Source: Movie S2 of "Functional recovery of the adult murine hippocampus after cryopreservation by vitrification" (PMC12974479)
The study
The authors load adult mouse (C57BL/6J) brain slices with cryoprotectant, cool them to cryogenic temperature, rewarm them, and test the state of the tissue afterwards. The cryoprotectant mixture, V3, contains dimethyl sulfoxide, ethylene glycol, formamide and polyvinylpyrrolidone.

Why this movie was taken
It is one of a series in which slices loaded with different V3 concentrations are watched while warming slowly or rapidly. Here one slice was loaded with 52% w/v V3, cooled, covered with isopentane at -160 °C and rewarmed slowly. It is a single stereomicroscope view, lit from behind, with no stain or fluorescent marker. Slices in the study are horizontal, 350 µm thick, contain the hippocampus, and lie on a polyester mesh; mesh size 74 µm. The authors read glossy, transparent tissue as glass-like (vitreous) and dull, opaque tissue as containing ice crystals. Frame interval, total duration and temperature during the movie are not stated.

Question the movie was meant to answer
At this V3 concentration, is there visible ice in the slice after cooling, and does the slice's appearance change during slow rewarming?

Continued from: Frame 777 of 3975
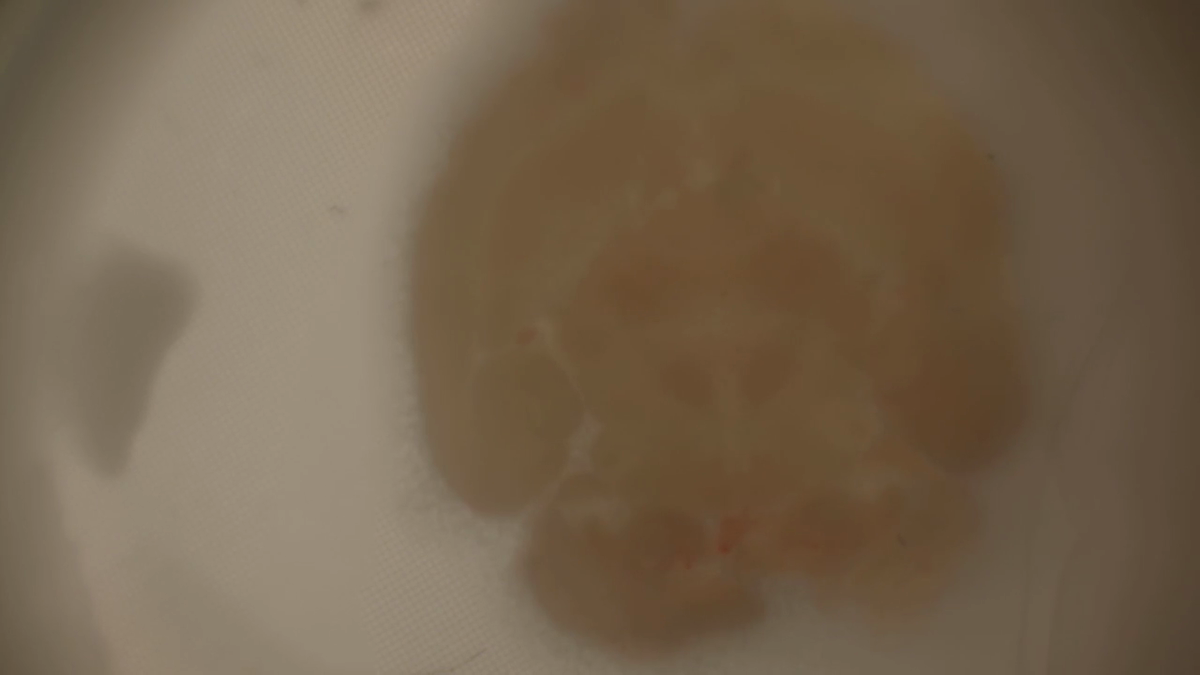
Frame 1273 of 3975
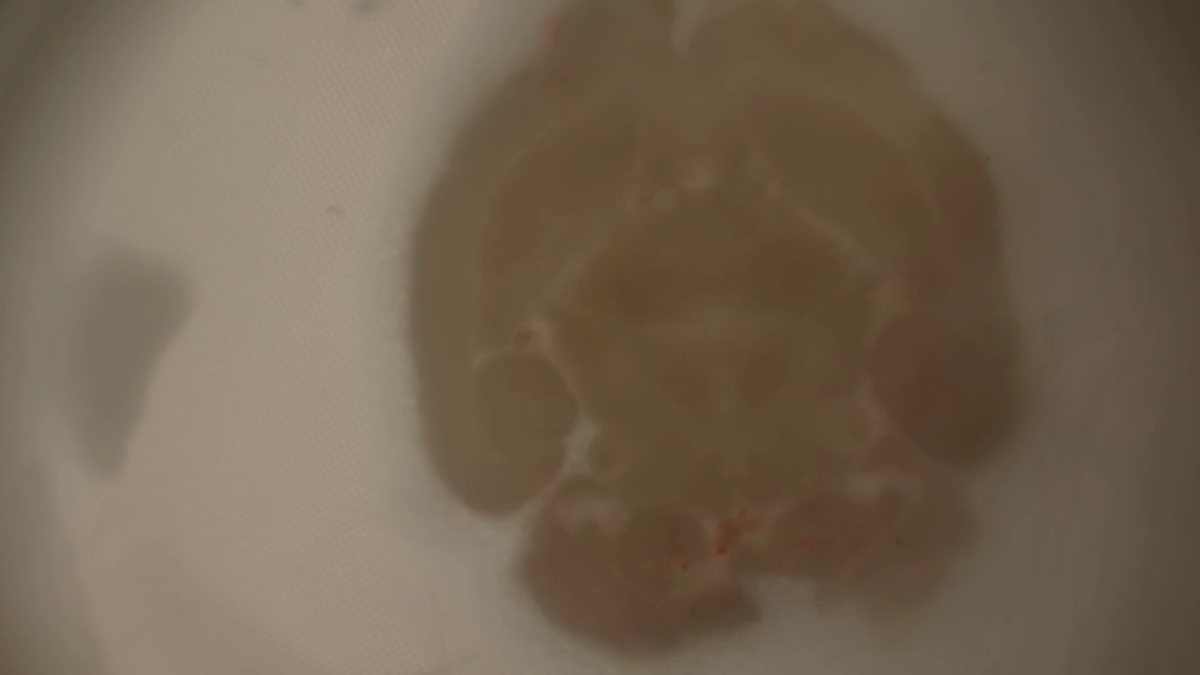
The slice reaches its most opaque state, probably because ice has now formed throughout the neuropil. Transmission falls more and more slowly, levels off between about frames 1060 and 1250 at roughly 61% of the field's light in cortex, 55% in hippocampus and 47-48% in thalamus, and then stops falling. The bare field beside the first hemisphere does not dim over the same time, so exposure does not explain it. A plateau is expected once the water that can freeze has frozen and the remaining solution is too concentrated to freeze at that temperature.

The anatomy emerges much further across both hemispheres. The pale inner border beside the thalamus becomes continuous, the anterior midline fissure appears, and the denser lateral lobe gains a distinct rounded edge. A pale outer arc now parallels the cortex in both hemispheres, where the external capsule should lie. Myelin is normally the darker tissue in transmitted light, so its contrast is inverted: water-rich grey matter is probably scattering more light because it holds more ice. A 45% slice in the same study, reported as completely crystallised on cooling, shows the same pale capsule when its movie starts.

I see no melting, swelling or cracking, and no single crystal is resolved.

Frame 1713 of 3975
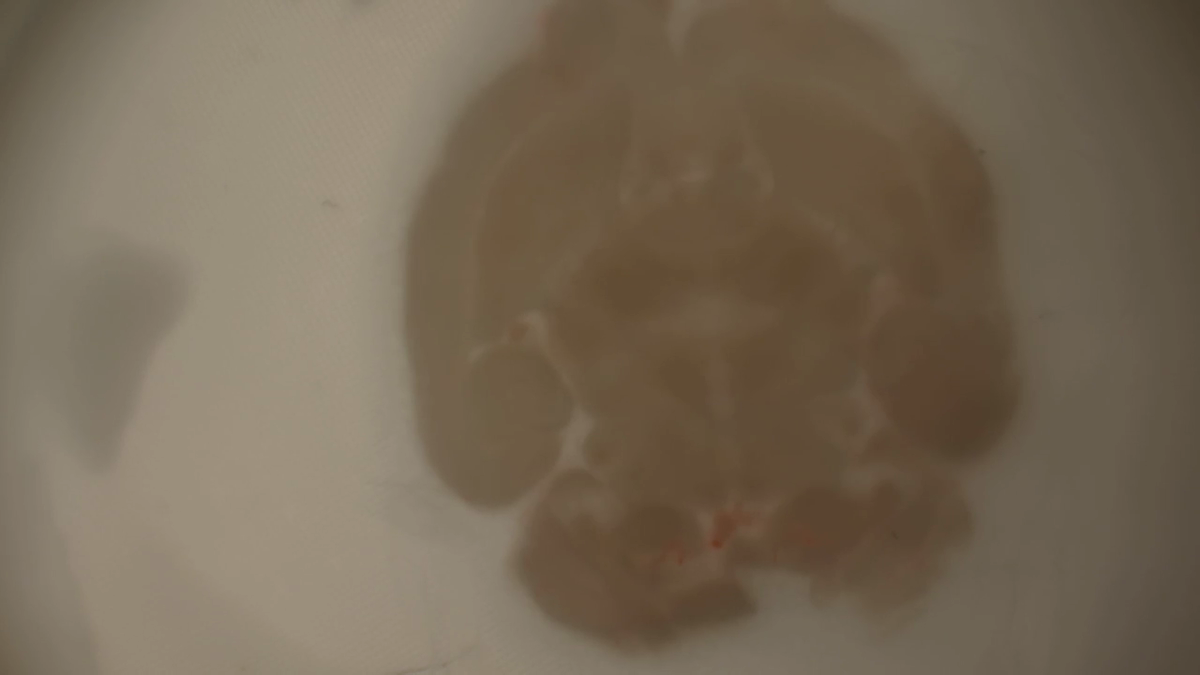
The slice has begun to lighten, so its ice is probably starting to melt at the edges of the crystals as the temperature rises. The cortex on the first side recovers from about 61% to 66% of the field's light, and hippocampus, striatum and thalamus rise with it, while the field beside that hemisphere stays the same. The rise is slow and shared by all regions, as expected when fine ice dissolves gradually back into a concentrated solution that has no single melting point. The denser lateral lobe also lightens, but its own field brightens too, so that change says less.

Contrast is also redistributed between structures. The pale border beside the thalamus weakens, while paired curved lines flanking the anterior midline, probably septal or fornix borders, become clearer, as does the midline streak. The cortical arc stays paler than the grey matter on either side, so most of the ice is probably still present.

The mesh and nearby fibre soften, so clearing liquid above the slice is not the cause of the lightening. Posterior reddish areas, probably residual blood, show more widely, most likely unmasked rather than flowing. The tissue stays dull and its outline intact.

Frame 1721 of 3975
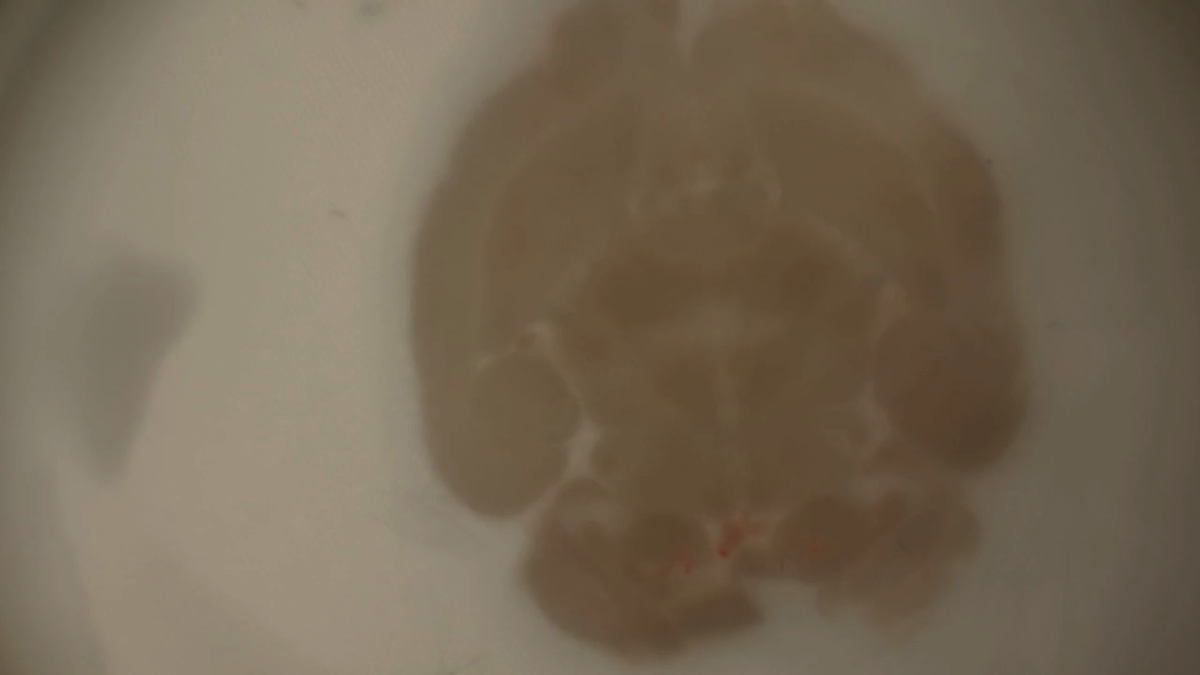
The slice shows no visible change in the physical state of its water over these eight frames. Its tissue, the nearby fibre and the blurred shadow beside it all shift the same way by a similar amount, so the sample or view was displaced. The cortex and posterior lobes keep their outlines, with no sign of swelling, shrinkage or cracking.

The septal borders, midline streak, paired dark thalamic or brainstem patches and reddish, probably blood-filled, spots all keep their arrangement. Small differences in crispness come with the shift, and the mesh outside the tissue softens too, so they say little about ice.

The neuropil stays dull, neither clearing as melting ice should nor clouding or darkening from a spreading front. The slight lightening in my last note does not visibly continue here, but so short an interval cannot test whether scattering is slowly falling. Fine ice formed during cooling remains possible.

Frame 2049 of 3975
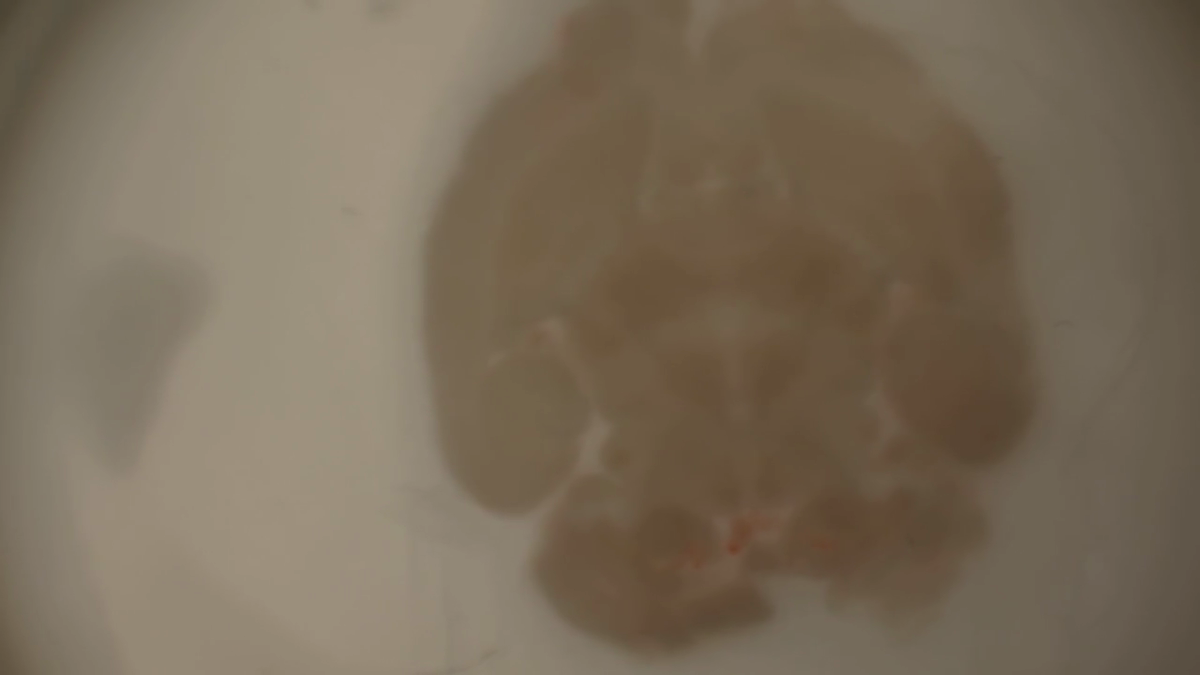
The slice continues the slow lightening that began in the preceding long interval, probably as fine ice melts back, without a visible front. Cortex on the first side rises from about 66% to 70% of the field's light. The paired dark patches beside the midline lighten by about the same amount, so they stay visible because they began darker, not because ice is growing in them. The field beside that hemisphere is unchanged.

Inverted contrast between grey and white matter is also weakening. The border around the first hippocampus, paler than its surroundings while the tissue was darkest, fades until it cannot be told from them, and the border beside the thalamus loses some of its paleness, whereas the straight septal borders remain. If grey matter had been scattering extra light from ice, losing some of it would bring it closer to the tracts in just this way. The nearby fibre blurs and fades, so haze or defocus could soften the thin lines too, though it would not raise the mean light through cortex and thalamus together.

Slice, fibre and neighbouring shadow drift together late in the interval. The cortex and posterior lobes keep their outlines, with no visible swelling, shrinkage or cracking, and the tissue remains dull rather than glassy.

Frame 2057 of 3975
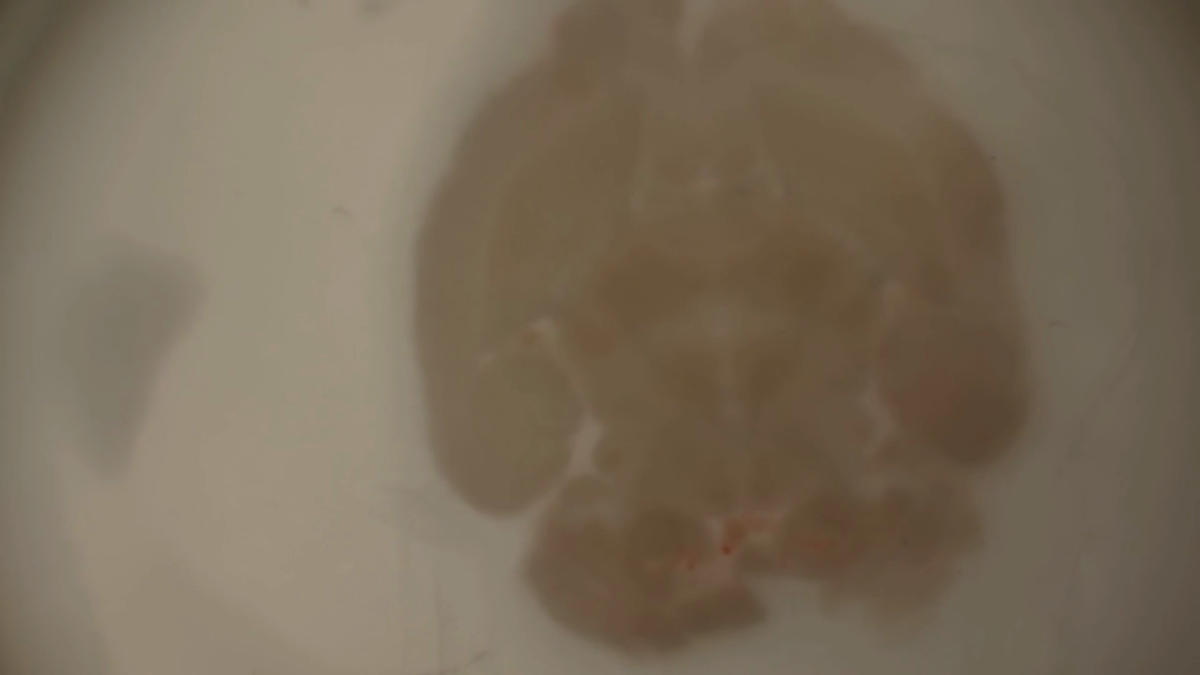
The slice shows no visible change in the physical state of its water over these eight frames. Its cortical edges and posterior lobes, the nearby fibre and the neighbouring shadow all move the same way by a similar amount, so the sample or view shifted. The gap between hemispheres and the clefts beside the posterior lobes keep their shapes, giving no sign of swelling, shrinkage or cracking.

The paired dark patches and the pale outer arc, probably external capsule, look marginally crisper, but so does the fibre, which contains no neuropil. Sharpness that recovers this quickly, along with movement, is explained by optics and not by ice. The slow lightening and the fading hippocampal border of the preceding interval are different in kind, because they built up over hundreds of frames.

The neuropil stays dull, with no front and no burst of clearing. This interval is too short to test whether its ice is still melting.

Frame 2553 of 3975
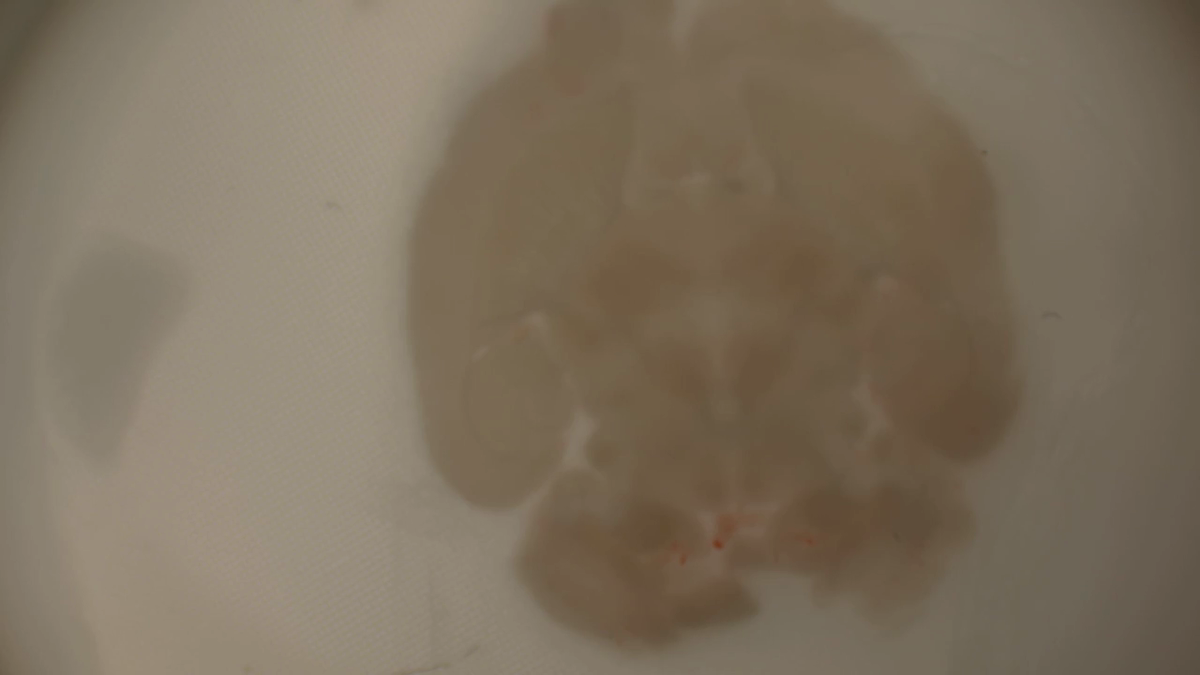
The slice keeps lightening as its ice probably melts, and normal contrast between grey and white matter begins to return. Cortex on the first side rises from about 70% to 74% of the field's light with hippocampus and striatum, while the field there is unchanged, so brighter lighting does not explain it. The denser lateral lobe loses much of its darkness, somewhat more than its own brightening field can account for.

A thin, dark curved line emerges inside both posterior lateral lobes. In the first hemisphere it lies where the hippocampal border was pale, so the same fibre layer, probably alveus or external capsule, has gone from lighter to darker than its surroundings. The pale border beside the thalamus similarly stops being paler than the tissue on both sides. Defocus or haze can hide a tract but should not make it change sign. Grey matter losing the extra scatter of ice would do so, leaving myelin as the stronger scatterer, as in normal backlit brain.

The mesh sharpens modestly, so clearer liquid contributes to fine detail. Warming solution that better matches membranes is a rival for part of the lightening. A small grey spot beside the septal midline could be a bubble. The cortical arc is still faintly pale, so ice probably remains.

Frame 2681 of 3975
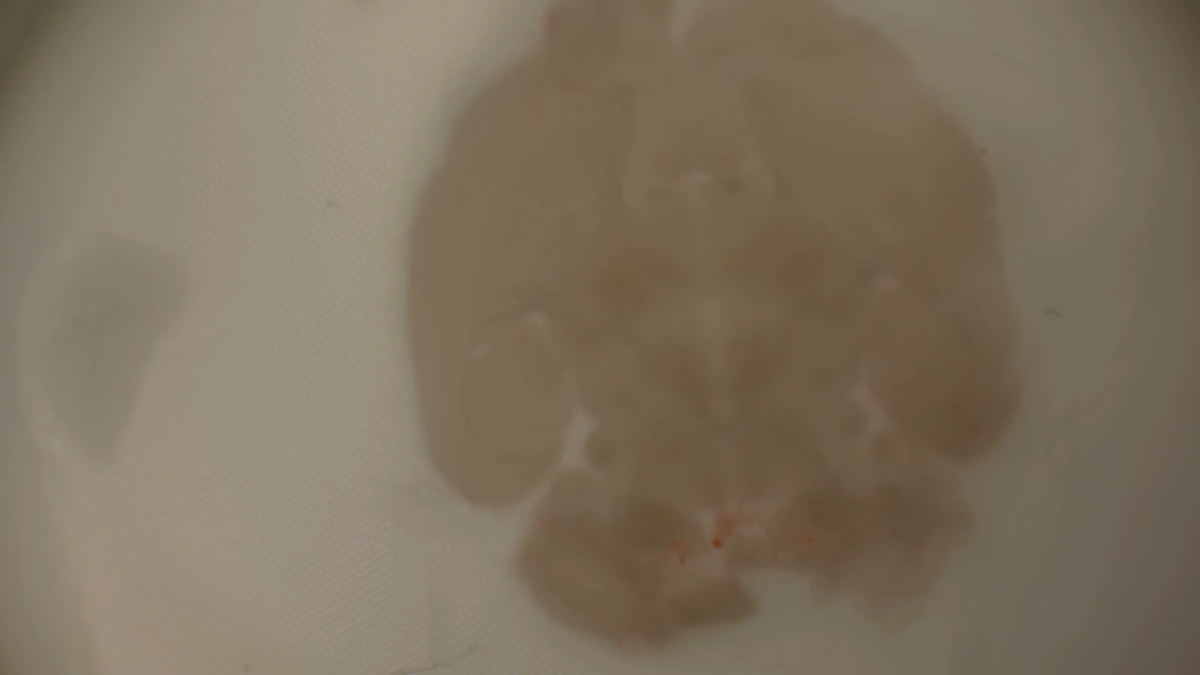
The slice is lightening slightly faster than before, probably as more of its fine ice melts. Cortex on the first side rises by about two percentage points relative to the field, and the paired dark patches beside the midline and the denser lateral lobe lighten with it. The slice stays still, and the mesh outside is no blurrier, which argues against movement or haze.

The dark curved line around each hippocampus holds its contrast or strengthens a little, so the return of myelin as the darker tissue is maintained. The septal borders and the thin pale cleft beside one hippocampus remain distinct or sharpen, so fine anatomy is not simply being smeared out. The cleft stays pale throughout, as an opening that passes light should, which separates it from the fibre layer beside it.

A warming solution matching membranes and myelin more closely could also even out regions, but it would not readily favour dark myelin. The tissue remains dull and a faintly pale cortical arc persists, so melting is probably partial.

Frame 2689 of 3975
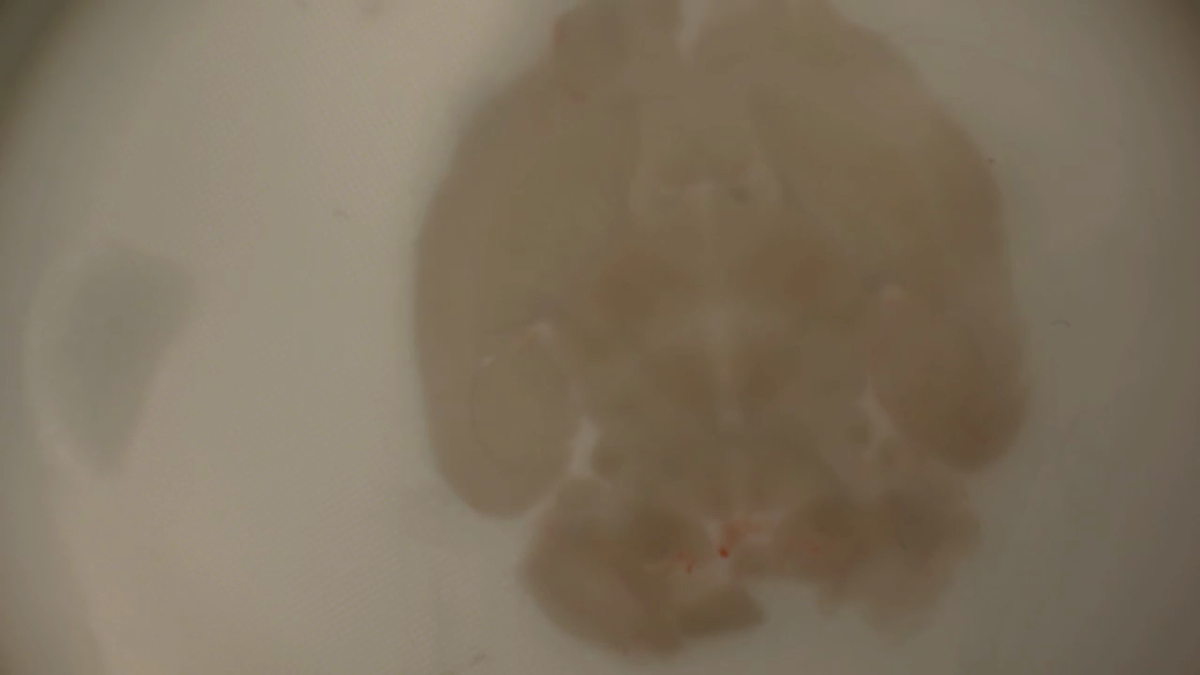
The slice shows no visible change in the physical state of its water over these eight frames. Its cortical edges, ventricular clefts and posterior lobes shift the same way as the nearby fibres by a similar amount, so the sample or view was displaced. The outline is kept, with no sign of swelling, shrinkage or cracking.

The thin pale cleft beside one hippocampus softens and the grey spot near the septal midline fades, while the paired dark midline patches look as distinct as before or slightly more so. The mesh and fibres outside the tissue blur too, so optics explain this better than ice. The dark line around each hippocampus survives the shift, so it belongs to the tissue.

The neuropil stays dull, with no front and no burst of clearing. The slow lightening seen over longer intervals still stands, but so short an interval cannot test it, and fine ice remains likely.

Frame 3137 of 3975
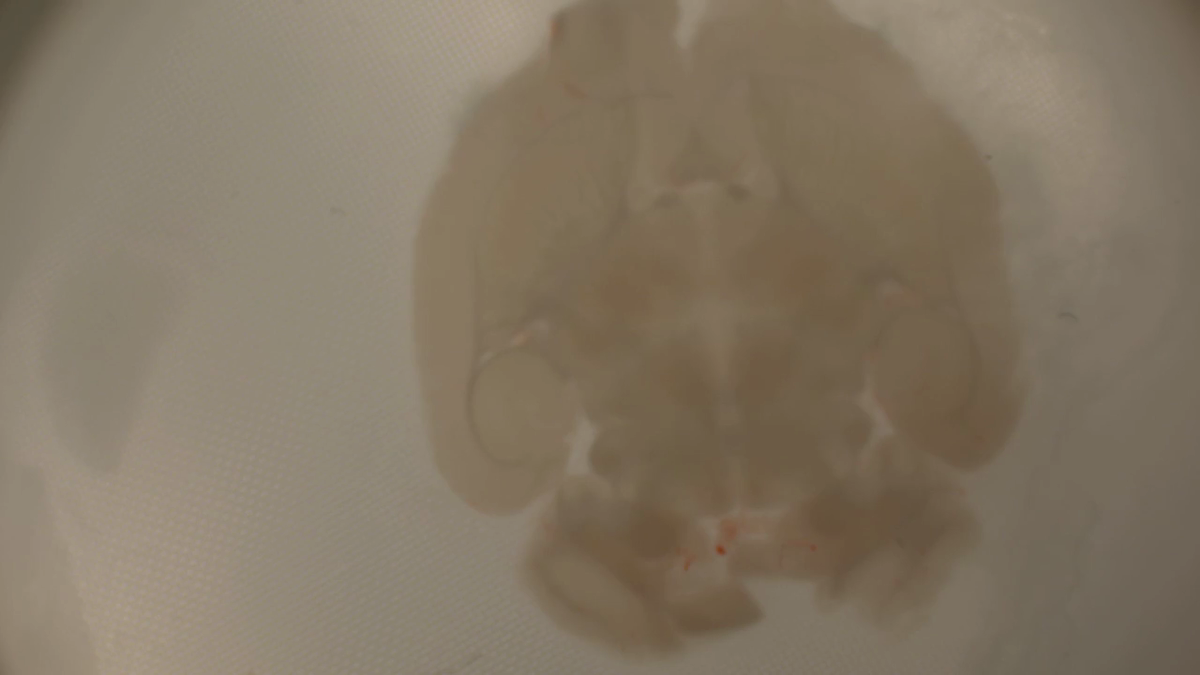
The slice clears faster than at any earlier time, so most of the ice in its first hemisphere is probably melting now. Cortex there rises from about 76% to 88% of the field's light, at three to four times its earlier rate in the last part of the interval, and hippocampus and striatum follow. The tissue brightens in absolute terms while the field dims slightly, so lamp brightness does not explain it. Ice in a concentrated solution typically melts faster as it nears its final melting point, which would give this acceleration.

Myelinated tracts now stand out dark against paler grey matter. The dark line around the first hippocampus becomes about four times stronger, its partner on the other side about twice, and late in the interval thin dark lines emerge along the cortex and across the anterior forebrain, where external capsule and forceps should lie. On the second side the capsule has only faded to neutral, so that hemisphere lags. Grey matter losing the extra scatter of ice fits this reversal.

The mesh sharpens only a little, and residual blood resolves into thin, probably vascular, streaks, so clearer optics contribute without explaining the change. The outline holds and no ice front or crack appears. No thermometer or crystal image confirms melting directly.

